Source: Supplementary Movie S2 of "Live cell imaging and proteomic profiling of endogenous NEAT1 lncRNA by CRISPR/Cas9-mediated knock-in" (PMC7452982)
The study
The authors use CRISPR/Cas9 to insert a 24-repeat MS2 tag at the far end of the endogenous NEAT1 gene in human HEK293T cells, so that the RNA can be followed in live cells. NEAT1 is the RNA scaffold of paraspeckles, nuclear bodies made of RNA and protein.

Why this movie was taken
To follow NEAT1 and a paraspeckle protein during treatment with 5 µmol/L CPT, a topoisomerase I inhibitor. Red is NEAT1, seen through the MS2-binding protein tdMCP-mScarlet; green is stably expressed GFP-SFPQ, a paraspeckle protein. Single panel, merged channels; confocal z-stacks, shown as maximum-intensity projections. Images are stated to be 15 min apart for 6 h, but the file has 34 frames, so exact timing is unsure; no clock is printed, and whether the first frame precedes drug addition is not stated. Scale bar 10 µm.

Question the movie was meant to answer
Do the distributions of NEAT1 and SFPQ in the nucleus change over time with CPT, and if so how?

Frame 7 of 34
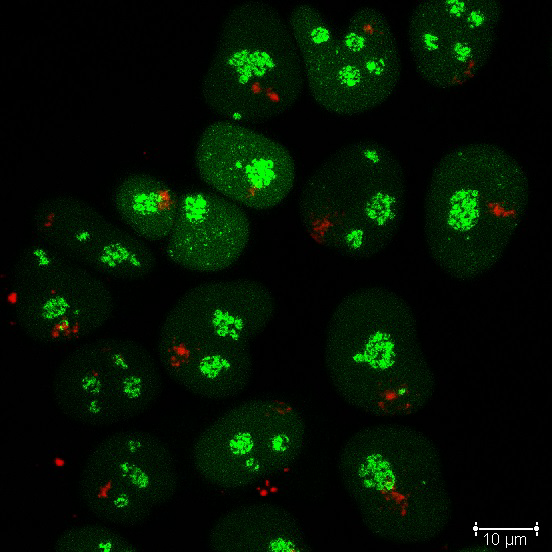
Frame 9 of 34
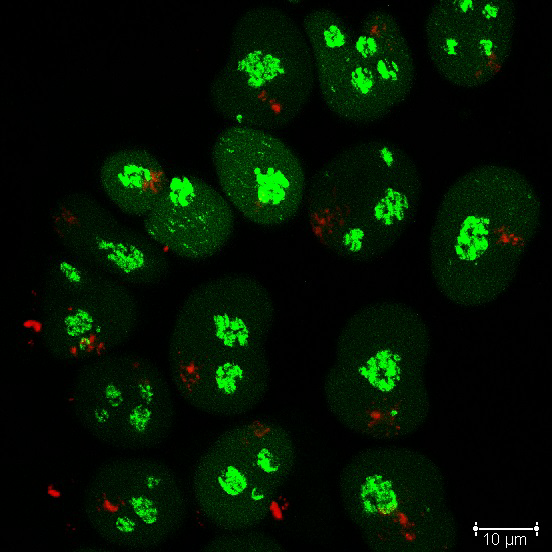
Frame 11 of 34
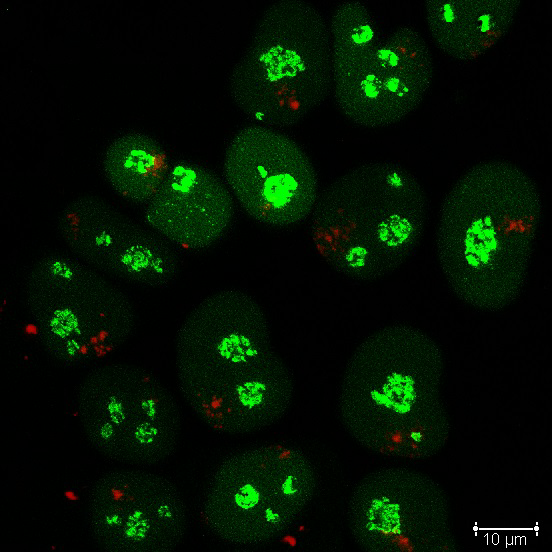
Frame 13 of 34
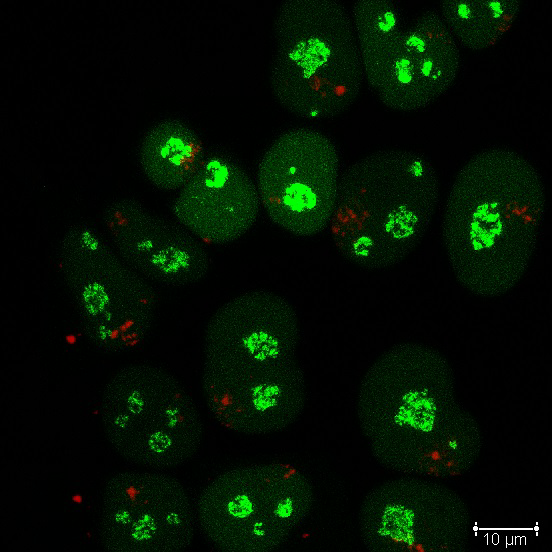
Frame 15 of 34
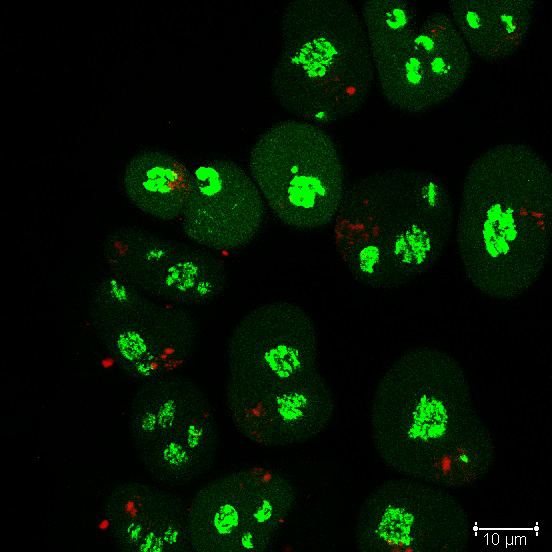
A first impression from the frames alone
NEAT1 spreads over hours but stays in one pole of the nucleus. The clusters fragment into many grains, yet the grains stay around the original site and do not mix through the nucleus. My notes put the spread in the three-compartment nucleus at about 1 µm at frame 4 and nearly 3 µm at frame 21. Freely moving RNP particles would be expected to explore a nucleus far faster than this. NEAT1 therefore seems to go from one assembly to a slow local territory, perhaps bound to chromatin or held by residual contacts. Freed NEAT1 might then occupy specific neighbouring chromatin. Seen: local spread. Inference: restricted movement.

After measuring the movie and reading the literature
Broken-up NEAT1 RNA often stays one-sided
In one drug-treatment movie, the RNA scaffold of paraspeckles crumbles into grains that, in two well-measured nuclei, creep outward over hours yet stay in one part of the nucleus; what holds them there was not tested.

Tests that would settle the cause - a chromatin label, second-scale tracking, photobleaching, transcription block - cannot be run on this movie. One test I could run, on whether grains keep their arrangement, succeeded in only one nucleus.

Paraspeckles are built on the RNA NEAT1. Under camptothecin the protein SFPQ moves to the nucleolus and NEAT1 crumbles. The first reader saw that the crumbs do not mix through the nucleus. At frame 21 all three named nuclei are polar beyond chance (3 of 3), as are 8 of 11 measurable nuclei. Over seven sampled frames it is 39 of 58 nucleus-frames, falling to 4 of 9 at frame 25. It is common, not universal: some nuclei fade to noise and in others grains surround the nucleolus.

Slow spreading could be measured in two of the three. In the three-compartment nucleus the cloud widens from 1.1 to 3.5 µm rms between frames 7 and 28 with at least 98% of red in one half; the large nucleus behaves alike. The brightest 200 pixels give the same result, so display gain is not the cause. None of 4 untreated clusters spreads over six hours.

The large nucleus turns about 230 degrees and its NEAT1 pole follows (r=0.97). That is 1 of 9 nuclei; four more correlate moderately and four weakly or not at all. It argues, with the sharp nuclear edge, against cytoplasmic aggregates in that nucleus.

Against a null that jitters each grain by about 1 µm, with the largest blob removed, the three-compartment nucleus keeps its grain pattern in 12 of 19 steps, 8 of 10 late ones. The large nucleus manages 6 of 18 and the other six eligible nuclei few or none. The strong correlations in a check overstated the case.

So grains are hindered in at least two nuclei; how is inference. Chromatin binding is plausible because NEAT1 contacts gather near its gene, yet inert beads in nuclei are also obstructed. Local supply with decay is not excluded, although camptothecin cuts NEAT1 to about a fifth, nor is a dim dispersed pool.

The source paper reports break-up and says NEAT1 'finally dispersed into the nucleoplasm'; its Fig. 5B shows one-sided clouds without comment. The nearest paper, PMC7178590, found small NEAT1_2 speckles after DNA-binding drugs and proposed DNA tethering. What is left as new is a slow, one-sided spread measured live in two nuclei of one movie.

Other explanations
1. Local supply of short-lived or mobile grains from the NEAT1 gene, decay keeping the cloud local: about 20%. For: grains surround the original site; failed arrangement test in the large nucleus fits turnover. Against: CPT lowers NEAT1 to about 0.2 of control at 4 h by RT-qPCR (Fig. 4G); arrangement persists in the three-compartment nucleus. Not excluded; needs a transcription-blocked movie.
2. A diffuse majority below the display's black level, with only slow remnants seen: about 20%, may coexist. For: fading signal, weaker polarity at low threshold. Against: near and far grain-free levels alike.
3. Residual NEAT1-NEAT1 or protein links making one loose gel: about 10%. For: arrangement kept in 1 nucleus. Against: cloud widens to several µm with separate grains.
4. Cytoplasmic MCP aggregates or lysosomes on one side: about 3%. Against: edge of cloud at nuclear edge, SFPQ overlap at f1, co-rotation.
5. Display gain or threshold: about 3% for the two nuclei. Against: brightest-200-pixel result and 0 of 4 untreated clusters spreading.
Rivals overlap and do not sum to one.

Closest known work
Nearest: PMC7178590 (opened, passages). Same: ActD and other DNA-binding drugs break paraspeckles into small NEAT1_2 speckles, SFPQ and NONO go to perinucleolar caps, DNA tethering proposed. Differs: smFISH counts; in the passages read, no CPT, no live following, no one-sided territory. Left as new: live measurement that grains stay one-sided and spread slowly, in 2 nuclei.
PMC7452982 (source, opened): same movie, break-up and 'dispersal'; no confinement.
PMC8791277 (opened, passages): NEAT1 neighbours around its chr11q locus; intact paraspeckles.
PMC535927 (opened, passages): obstructed motion of inert nuclear particles; no RNA.
PMC13086584 (abstract only): TDP-43 inhibits NEAT1_2 RNP condensation; not compared.

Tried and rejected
- 'Grains keep their arrangement in both clear nuclei': withdrawn for the large nucleus; its largest blob drove it.
- General co-rotation: withdrawn; strong in 1 of 9, moderate in 4, weak or none in 4.
- Brightening at f20-23 as new or unmasked NEAT1: debris outside nuclei brightens too.
- Late 'spread' of 5-7 µm in two31 and right19: noise.
- Nuclear-rim preference: no consistent peak.
- Frames 29-34: too dim for a spread or polarity claim in the two main nuclei, although 4 of 5 measurable nuclei are polar at f34.

